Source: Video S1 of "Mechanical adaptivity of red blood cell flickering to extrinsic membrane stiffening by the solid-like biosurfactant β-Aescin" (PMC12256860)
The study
The authors film living red blood cells from healthy donors, kept in a glucose-containing phosphate buffer, with or without β-aescin, a surfactant that inserts into lipid membranes. They trace the cell outline at the equator by high-speed video microscopy and measure its position over time. Chemically fixed cells and lipid vesicles are used for comparison.

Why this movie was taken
It is the example of the raw single-cell imaging behind the outline measurements. One human erythrocyte is seen by phase contrast, in a single panel. There is no fluorescent marker; grey levels come only from the optics. The text mentions a stiffening agent when citing this video, but its caption names no treatment, so whether this cell had β-aescin is uncertain. No clock or scale bar is shown. Recordings for analysis were typically made at 2,000 frames per second for about 5 s or longer at 37 °C; whether this holds for this file is not stated, and many frames are duplicates.

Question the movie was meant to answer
How does the shape of a single red blood cell, particularly its outline, behave over time?

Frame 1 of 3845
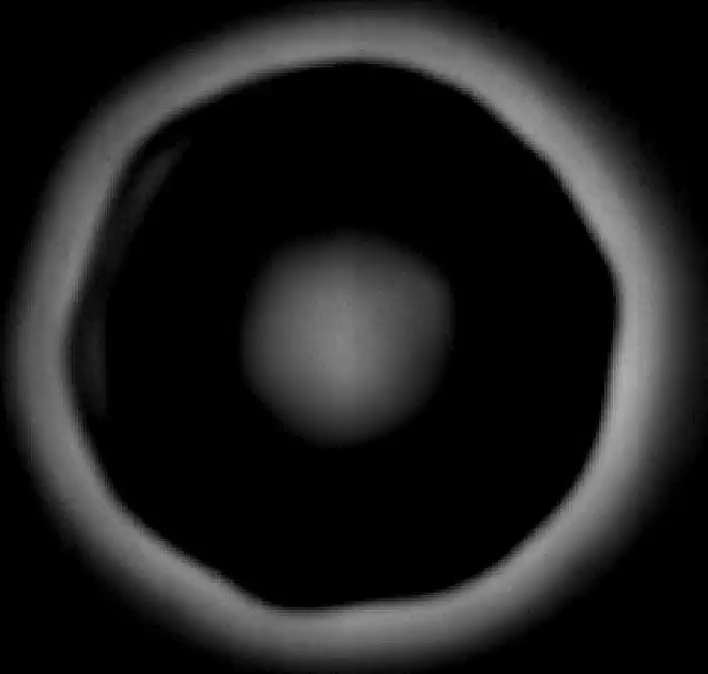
A human red blood cell is a bag of concentrated haemoglobin with no nucleus, wrapped in a lipid bilayer that is pinned to an elastic spectrin–actin network through ankyrin and protein 4.1 complexes. Its membrane area exceeds what a sphere of the same volume would need, so it settles into a biconcave disc that can fold through capillaries. That slack also lets the membrane flicker: thermal collisions, and by many accounts ATP-dependent activity at the skeleton, push it in and out, while bending stiffness, tension, skeletal shear and cytoplasmic viscosity limit the motion. β-Aescin inserts into the bilayer and could change these limits, so the outline serves as a mechanical readout.

This cell is a discocyte seen face-on. Its thick, haemoglobin-rich rim appears dark by phase contrast and surrounds a brighter, thinner dimple; the outer halo is optical. The cell shows no spicules and has not become a sphere or a pale ghost, so it has kept its haemoglobin and its spare membrane. Its equator is not a perfect circle but has gently flattened stretches meeting at blunt corners, and the dimple sits slightly off-centre. These may be fluctuations caught at one instant or lasting irregularities of this cell; one frame cannot separate them, nor reveal whether β-aescin is present.

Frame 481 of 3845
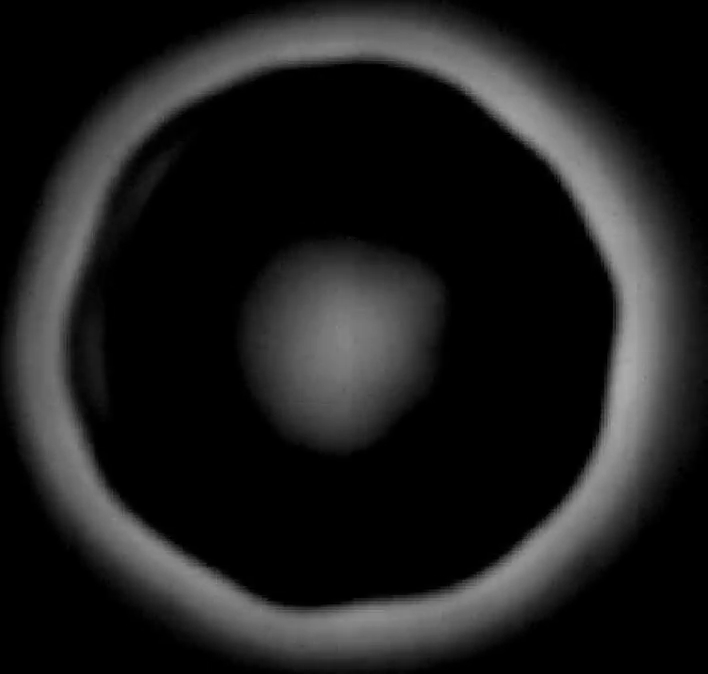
The membrane is flickering around a stable resting shape: the disc keeps its size, dimple and dark haemoglobin-rich rim, while its surface shifts locally. In the image the dimple's border moves most, by roughly 4% of its radius against about 0.5% for the equator. It is drawn out into a blunt point on one side many times over, softens between, and ends angular. This repeated back-and-forth suggests fluctuation rather than progressive shape change, and the point is rarely lost altogether. The two membranes lie closest there and the thickness slopes gently, so a small height change probably displaces the border a long way; the larger excursion need not mean a softer membrane.

The equator moves less. Some flattened stretches bow out, straighten or dent slightly from instant to instant, but the main blunt corners stay put. This partly answers the earlier question: the corners outlast the flicker, so they are probably lasting features of this cell, perhaps from uneven skeletal tension or adhesion to the glass, and the cell has not visibly rotated. Thermal and ATP-driven motion cannot be separated here, nor does this motion tell us whether β-aescin is present.

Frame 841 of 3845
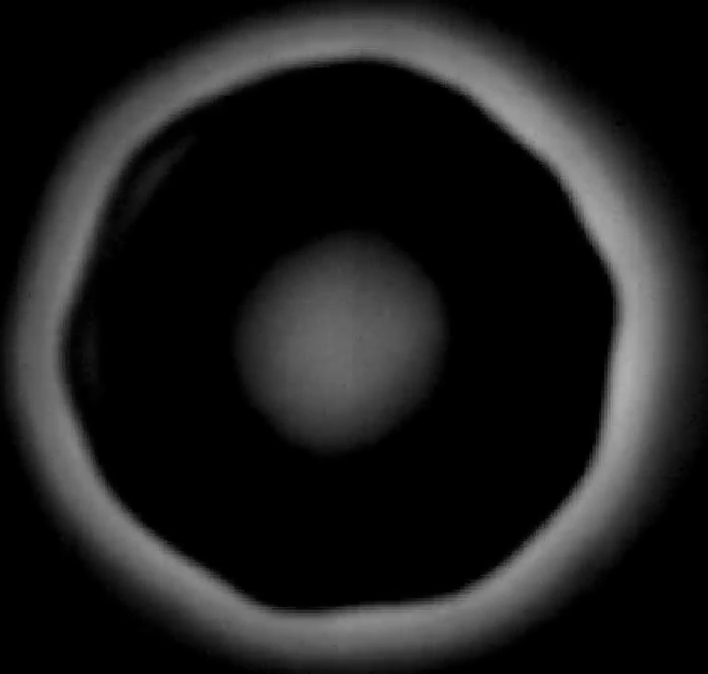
The cell keeps fluctuating about the same resting shape, with no net swelling, shrinkage or crenation. The dimple's blunt point softens and sharpens repeatedly on the same side without quite disappearing, and the interval ends with it weak, leaving a rounder, slightly oval dimple. A point that is always there to some degree suggests that the resting disc itself is asymmetric, with random bending superimposed. The dimple also ends a little dimmer, which could mean a slightly thicker centre, but its brightness has swung this far both ways within the interval, and phase contrast does not give height directly.

At the equator, the stretches between the lasting corners alternate between nearly straight, bowed out and shallowly indented, while the opposite side does not move in step. These are therefore local bends rather than the whole cell shifting. Small bends like these probably draw on spare membrane and displace cytoplasm, without needing the bilayer to stretch much. The membrane remains visibly flexible, but without a comparison cell this cannot show whether it has been stiffened.

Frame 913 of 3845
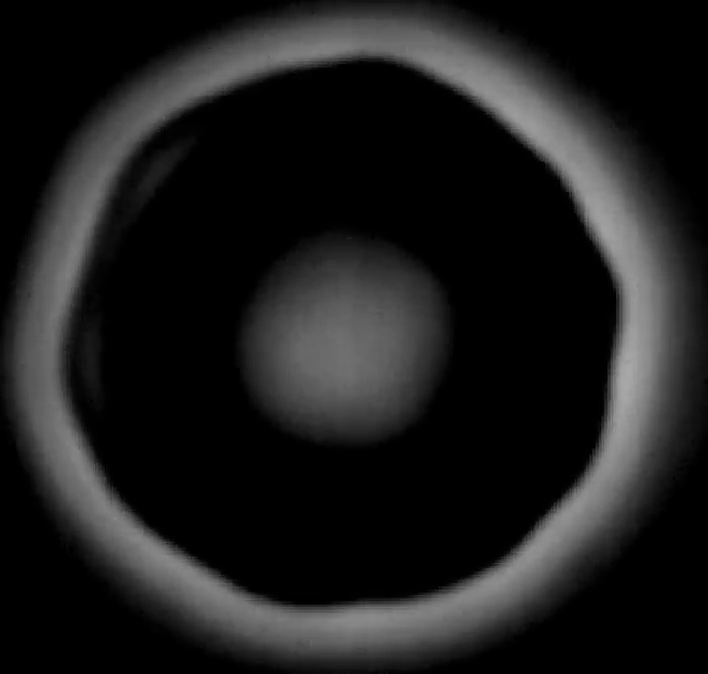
The cell is still flickering about one resting shape, and its dimple and nearby equator now appear to move at least partly independently. The dimple pushes out a blunt shoulder toward the same side as before, softens, sharpens again and finally rounds up. This further recurrence strengthens the case for a directional bias there, though not for its cause. The equator facing that shoulder is smoothly bowed during the first excursion but more angular, with a slight inward bend, during the later one. The dimple's shape therefore does not dictate the rim's. Probably the thin centre and the rim each bend in several local modes that overlap little. The equator's smaller sideways movement need not mean that the rim is held more firmly: in holographic height maps of other red cells, fluctuation was greatest over the thickest ring, and skeletal shear had little influence (PMC3416845).

Elsewhere, one lasting corner softens and a neighbouring stretch ends slightly indented, so the corners persist in position but not in sharpness. Overall size and the haemoglobin-rich rim are maintained, with no sign of lysis or a shift toward a sphere or spiculated cell.

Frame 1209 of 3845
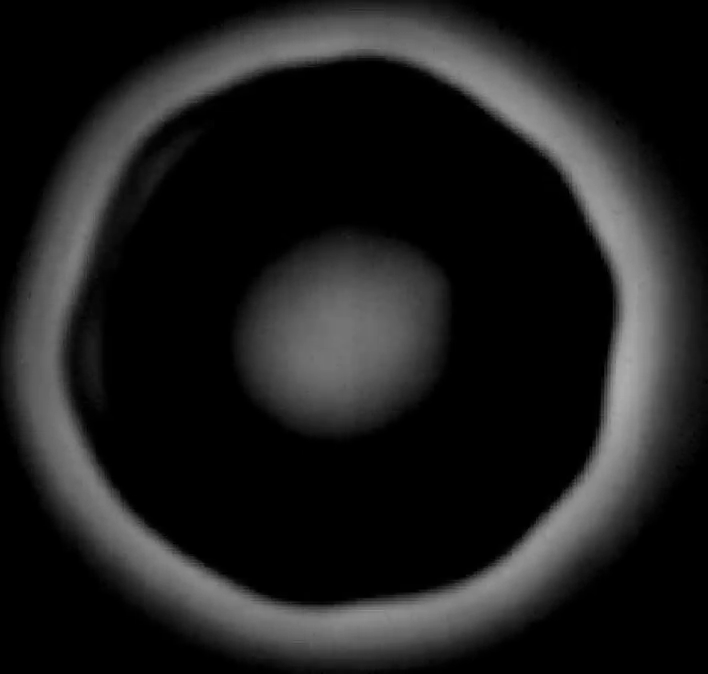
The thin centre goes through its strongest excursion so far, while the cell as a whole stays at the same resting shape. From nearly round, the dimple sharpens its familiar shoulder, and for a short run of frames around 990–1030 its flank below the shoulder is flattened or drawn slightly inward, leaving a rounded triangle. The centre is at its dimmest near the start of this run. The two membranes have probably moved apart at the centre and flank while staying close at the shoulder, with haemoglobin solution shifting locally between these places. The dimple then flickers through squarish and rounded forms, the triangle returns more weakly, and it ends as a tilted oval that still carries the shoulder. This probably reflects several bending modes of the thin centre superimposed on an asymmetric resting shape.

The equator changes less: stretches beside the lasting corners dent slightly and straighten, while the corners keep their places. The centre brightens again after its low point, so the earlier dimming gives no sign of steady central thickening. None of this separates thermal from ATP-driven motion.

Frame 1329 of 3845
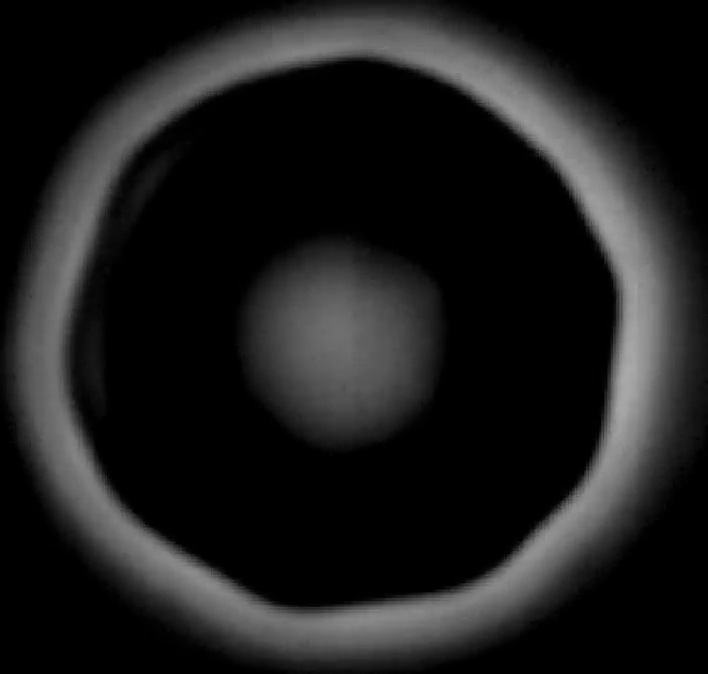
The rim bends no more than before, but one stretch of the equator between two lasting corners shows its bending clearly. That stretch alternates between nearly flat and bowed outward several times and then straightens into a shallow inward dent. Because it reverses, this looks like fluctuation rather than a lasting deformation. The dent shows that even the thick rim can briefly bend against its usual curvature, probably by using spare membrane while the skeleton and bilayer bending stiffness pull it back. A neighbouring stretch that began slightly indented ends fuller, so the bends are local; whether displaced cytoplasm links the two cannot be told.

The dimple passes from a tilted oval through a squarish outline to a rounder form, its shoulder softened but still on the familiar side. Its centre brightens midway and ends dimmer, as it has briefly before, so this need not mean lasting thickening. Overall size and the main corners hold.

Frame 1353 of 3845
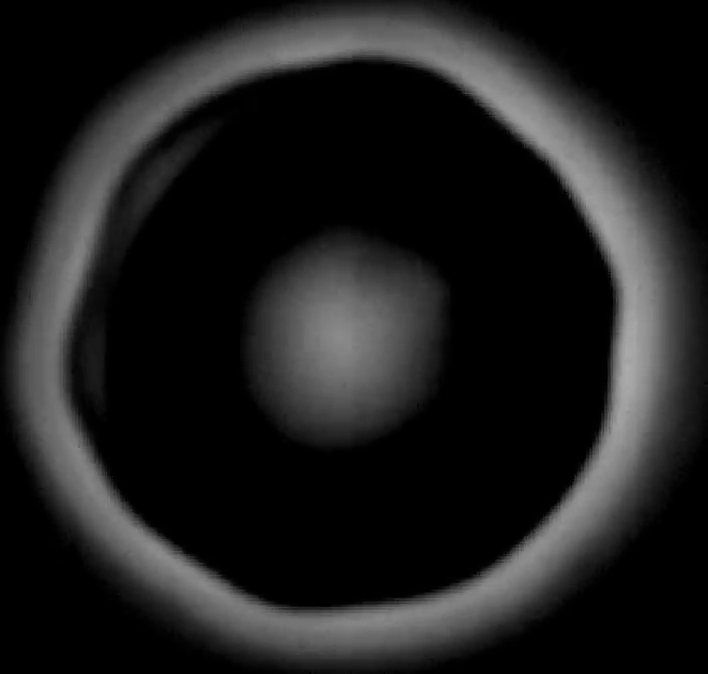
The rim's inward dent has relaxed, as expected if spare membrane bent briefly and the skeleton and bilayer then pulled it back. The dented stretch smooths early in the interval and ends bowed outward, while the stretch on the far side of the neighbouring lasting corner ends flatter. Cytoplasm displaced from one stretch could help fill the other, but independent local bends would look the same.

The dimple tilts into an oval with its familiar shoulder, then rounds up with the shoulder fainter, and its centre brightens again. That reversal supports reading the earlier dimming as fluctuation, probably in the distance between the two membranes, rather than lasting thickening.

On the side away from the shoulder, a faint bright band just inside the rim strengthens and lengthens as the adjacent equator flattens slightly. The rim's upper or lower surface may be sloping or thinning there, though phase-contrast edge effects could exaggerate it. The main corners and overall size hold.

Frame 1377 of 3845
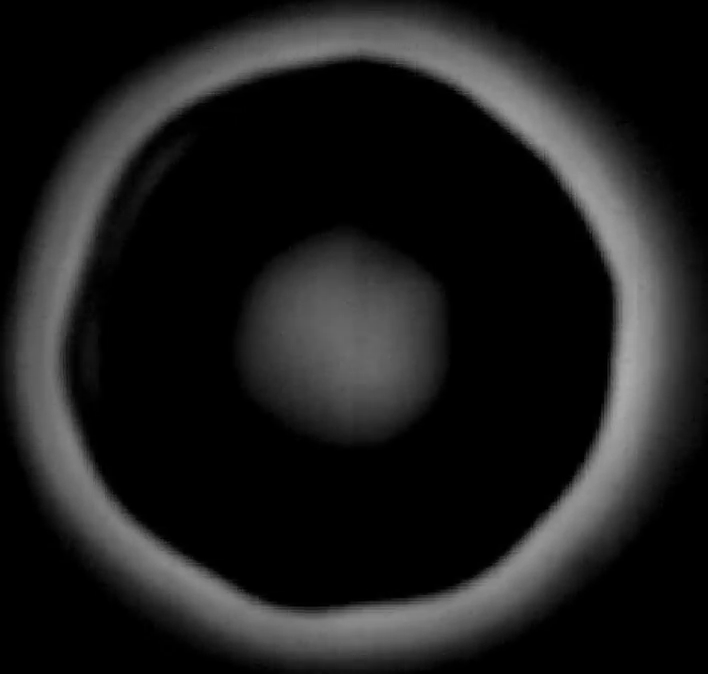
The rim is relaxing on the side away from the dimple's shoulder. The equator there, slightly flattened before, fills out into a smoother curve, and the bright band just inside it narrows and fades, mostly early in the interval. This reversal argues against lasting thinning of the rim. The cell surface there was probably tilted or lowered for a moment and then recovered as bilayer bending stiffness and the skeleton restored its curvature. An edge effect that follows the outline's shape could still contribute.

The thin centre moves through several bending patterns meanwhile. The dimple squares off at its familiar shoulder, stretches toward the opposite side, becomes a rounded triangle and then rounds up with blunt corners. The triangle's return fits the earlier idea of superimposed modes. The centre dims again late on, probably as the two membranes move apart locally, and earlier dimming reversed. The main equatorial corners and overall size hold, so the resting disc remains stable.

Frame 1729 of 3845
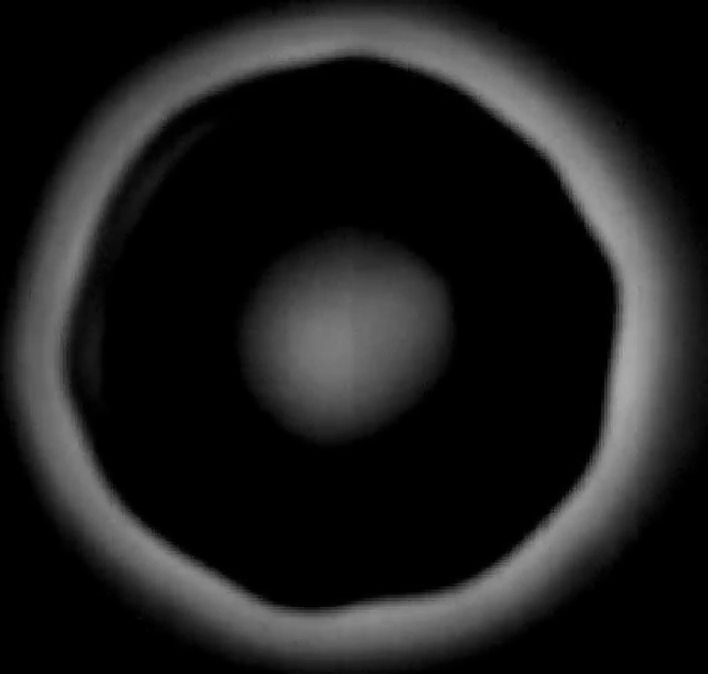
The cell's thin centre and rim keep bending around the same resting disc, each returning to favoured sites. The dimple pushes out its familiar shoulder, loses some of it, broadens, lengthens across its former width into a blunt diamond, then broadens again and ends as an oval tilted toward the shoulder. These reversals fit several bending modes superimposed on a lasting directional bias. The centre has brightened again, so the last dimming was also temporary, probably as the two membranes moved closer.

At the equator near the shoulder, one stretch straightens, partly refills, then ends slightly indented, which sharpens the neighbouring corner. Across the cell, the bright band inside the rim strengthens, nearly fades late on, then returns longer. Its recurrence suggests a rim surface that tilts or thins repeatedly at one place, perhaps where the resting shape is asymmetric, although an edge effect remains possible. Overall size and the main corners hold, with no progressive swelling or crenation.

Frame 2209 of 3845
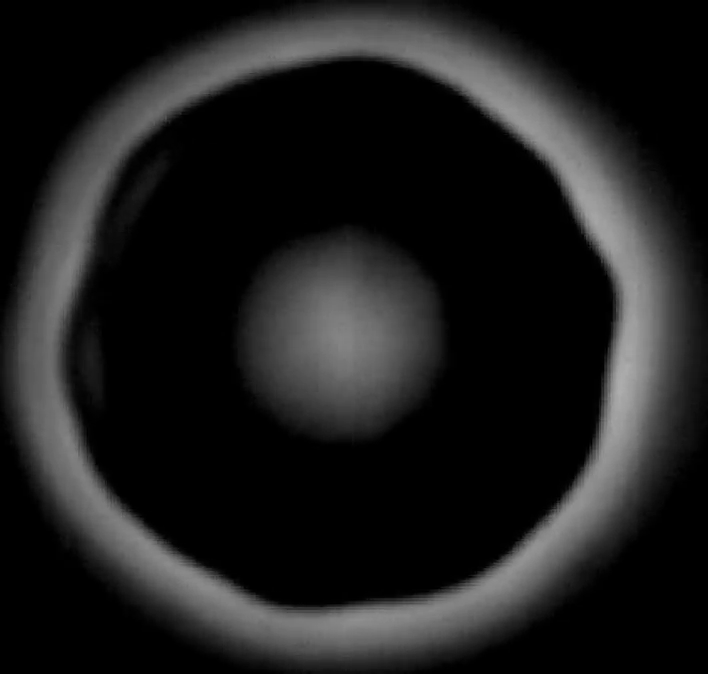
The cell keeps bending around its resting disc, and its rim now shows the same return to favoured sites as its dimple. Near the dimple's shoulder, the same stretch of equator switches repeatedly between nearly straight and dented, and ends dented. That side appears to rest almost flat, so a small fluctuation is enough to reverse its curvature, without that membrane having to be softer than the rest.

The dimple narrows, squares off, rounds, becomes a rounded triangle with its shoulder renewed, then ends nearly round with the shoulder weak. The rim is dented both with and without a strong shoulder, which again argues against tight coupling between them. The dimple's centre dims and recovers, giving no sign of lasting thickening.

The slowest change is across the cell. There, around frames 1850–1940, the equator sits slightly farther in and the bright band inside it is long, nearly joining its lower part. The rim surface was probably tilted over a longer strip, although edge optics would also brighten there as the outline moves in. By the end that corner has filled out again and the band is shorter, in two patches. Overall size and the main corners hold.

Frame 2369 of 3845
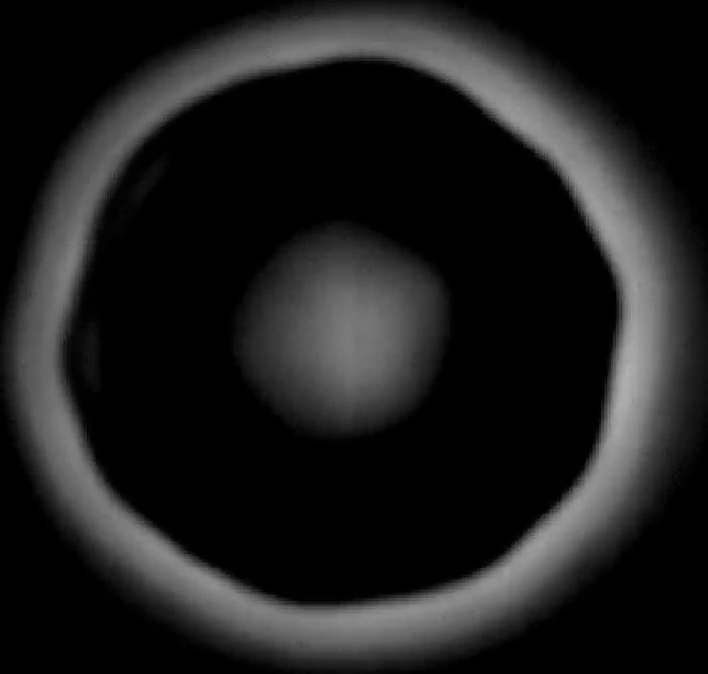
The rim near the dimple's shoulder bends on both sides of one lasting corner. The previously dented stretch fills out in the middle of the interval, is often dented again later, and ends nearly straight. The stretch on the other side of the corner is usually smooth but ends dented. The corner between them softens and sharpens but keeps its place. The skeleton or resting shape probably sets its position, while the flanking membrane has so little resting curvature that ordinary flicker tips it either way.

The dimple pushes out its familiar shoulder, broadens into a tilted oval, rounds up, then renews the shoulder as a blunt corner. The shoulder is pronounced both when the rim is smooth and when it is dented, again suggesting loose coupling. The centre ends somewhat dimmer, as it has reversibly before.

Across the cell, the two bright patches fade unevenly, the larger losing most of its brightness as the equator beside it fills out from an almost constant dent. The rim surface there is probably less tilted, though the shifted edge could itself dim the patch. Overall size holds.

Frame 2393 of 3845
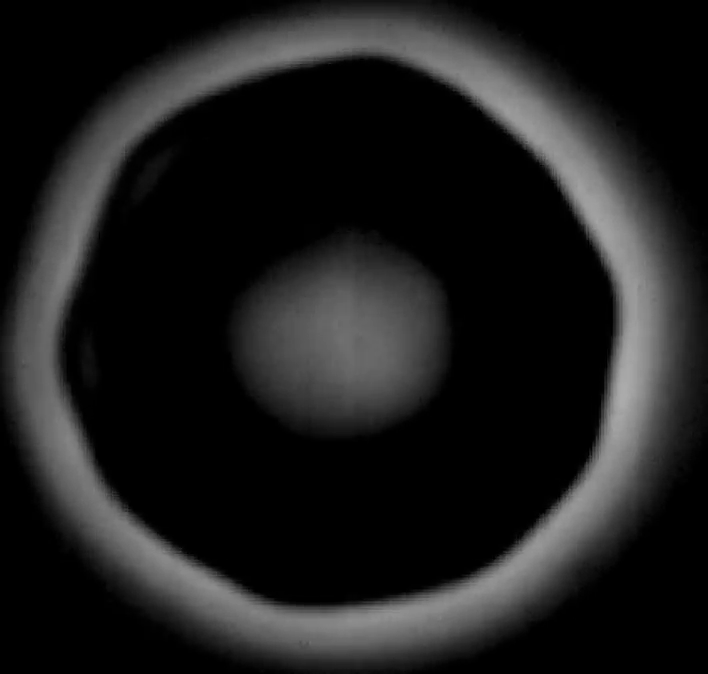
The rim near the dimple's shoulder is relaxing again. Its dented stretch becomes shallower, partly dents once more, and ends almost straight, and the corner beside it softens without moving. This further reversal fits a stretch with little resting curvature, where bilayer bending stiffness and the skeleton repeatedly pull small dents back; it does not require softer membrane there.

Across the cell, the equator straightens and a blunt corner sharpens at one end of that stretch, so curvature is being concentrated there as it relaxes elsewhere. The larger bright patch recovers slightly by the end, while its neighbour nearly fades and then returns; the rim surface probably tilts separately at the two spots, although edge optics could contribute. Both are much fainter than earlier in the recording.

The dimple first reaches out on its familiar side, then rounds there while one flank flattens and a blunt corner forms at the flank's end, away from the shoulder. Its bending modes therefore need not peak at the shoulder. The centre ends slightly dimmer, but overall size and the dark rim hold.

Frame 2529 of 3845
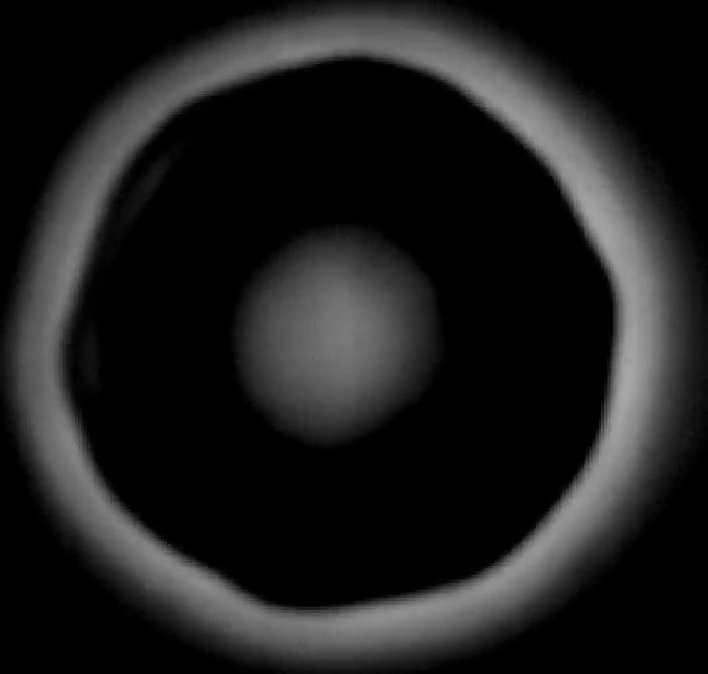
The cell's thin centre runs through another set of bending patterns, and its directional bias weakens without reversing. The dimple widens into an oval, squares off as the familiar shoulder sharpens, then rounds up. Late in the interval the flank below the shoulder flattens, the shoulder is nearly lost at single instants, and the dimple ends narrower and elongated across its earlier width, with a blunt point on the far side. The resting shape probably still leans toward the shoulder, while other bending modes can almost cancel it for a moment. The centre ends brighter, reversing the last dimming, probably as the two membranes draw closer.

On the side with the bright patches, the recently sharpened corner softens, so that concentration of curvature was temporary. Both patches stay faint, the larger one lengthening and shortening slightly, fitting repeated small surface tilts there. Roughly opposite the shoulder, a small dent beside a lasting corner becomes more frequent, eases and persists at the end. Dents are not confined to the shoulder side: they form wherever the resting equator is nearly flat. Overall size holds.

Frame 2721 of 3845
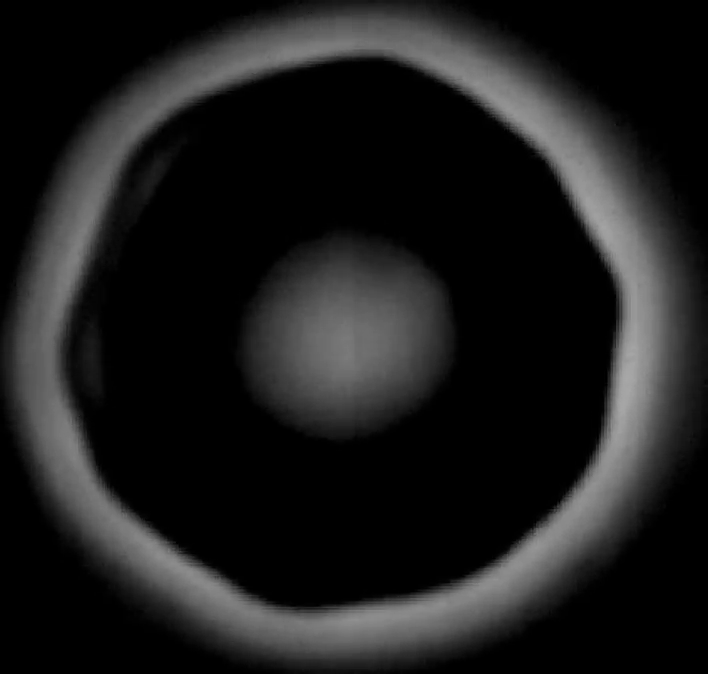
The rim near the dimple's shoulder is now dented most of the time. The flat stretch beside the blunt corner there, which earlier tipped in and out about equally often, is indented at roughly four instants in five, and the corner next to it looks sharper. It still straightens briefly, so flicker continues, but its resting position seems to have moved slightly inward. A slow change in skeletal tension, adhesion or the cell's overall shape could do this; nothing here identifies which.

The thin centre partly regains its directional bias. The dimple broadens, turns squarish, and shows its familiar shoulder repeatedly, on average more strongly toward the end, before relaxing into an oval tilted toward it. The dent is present with and without a strong shoulder, so the two need not be linked.

Roughly opposite, the small dent beside a lasting corner eases, returns and ends almost straight, so it too was a reversible bend. On the side with the bright patches, the equator straightens and its end corner sharpens again as both patches strengthen, with faint signal now bridging them. A broader strip of rim surface is probably tilted, although edge optics may contribute. Overall size holds.

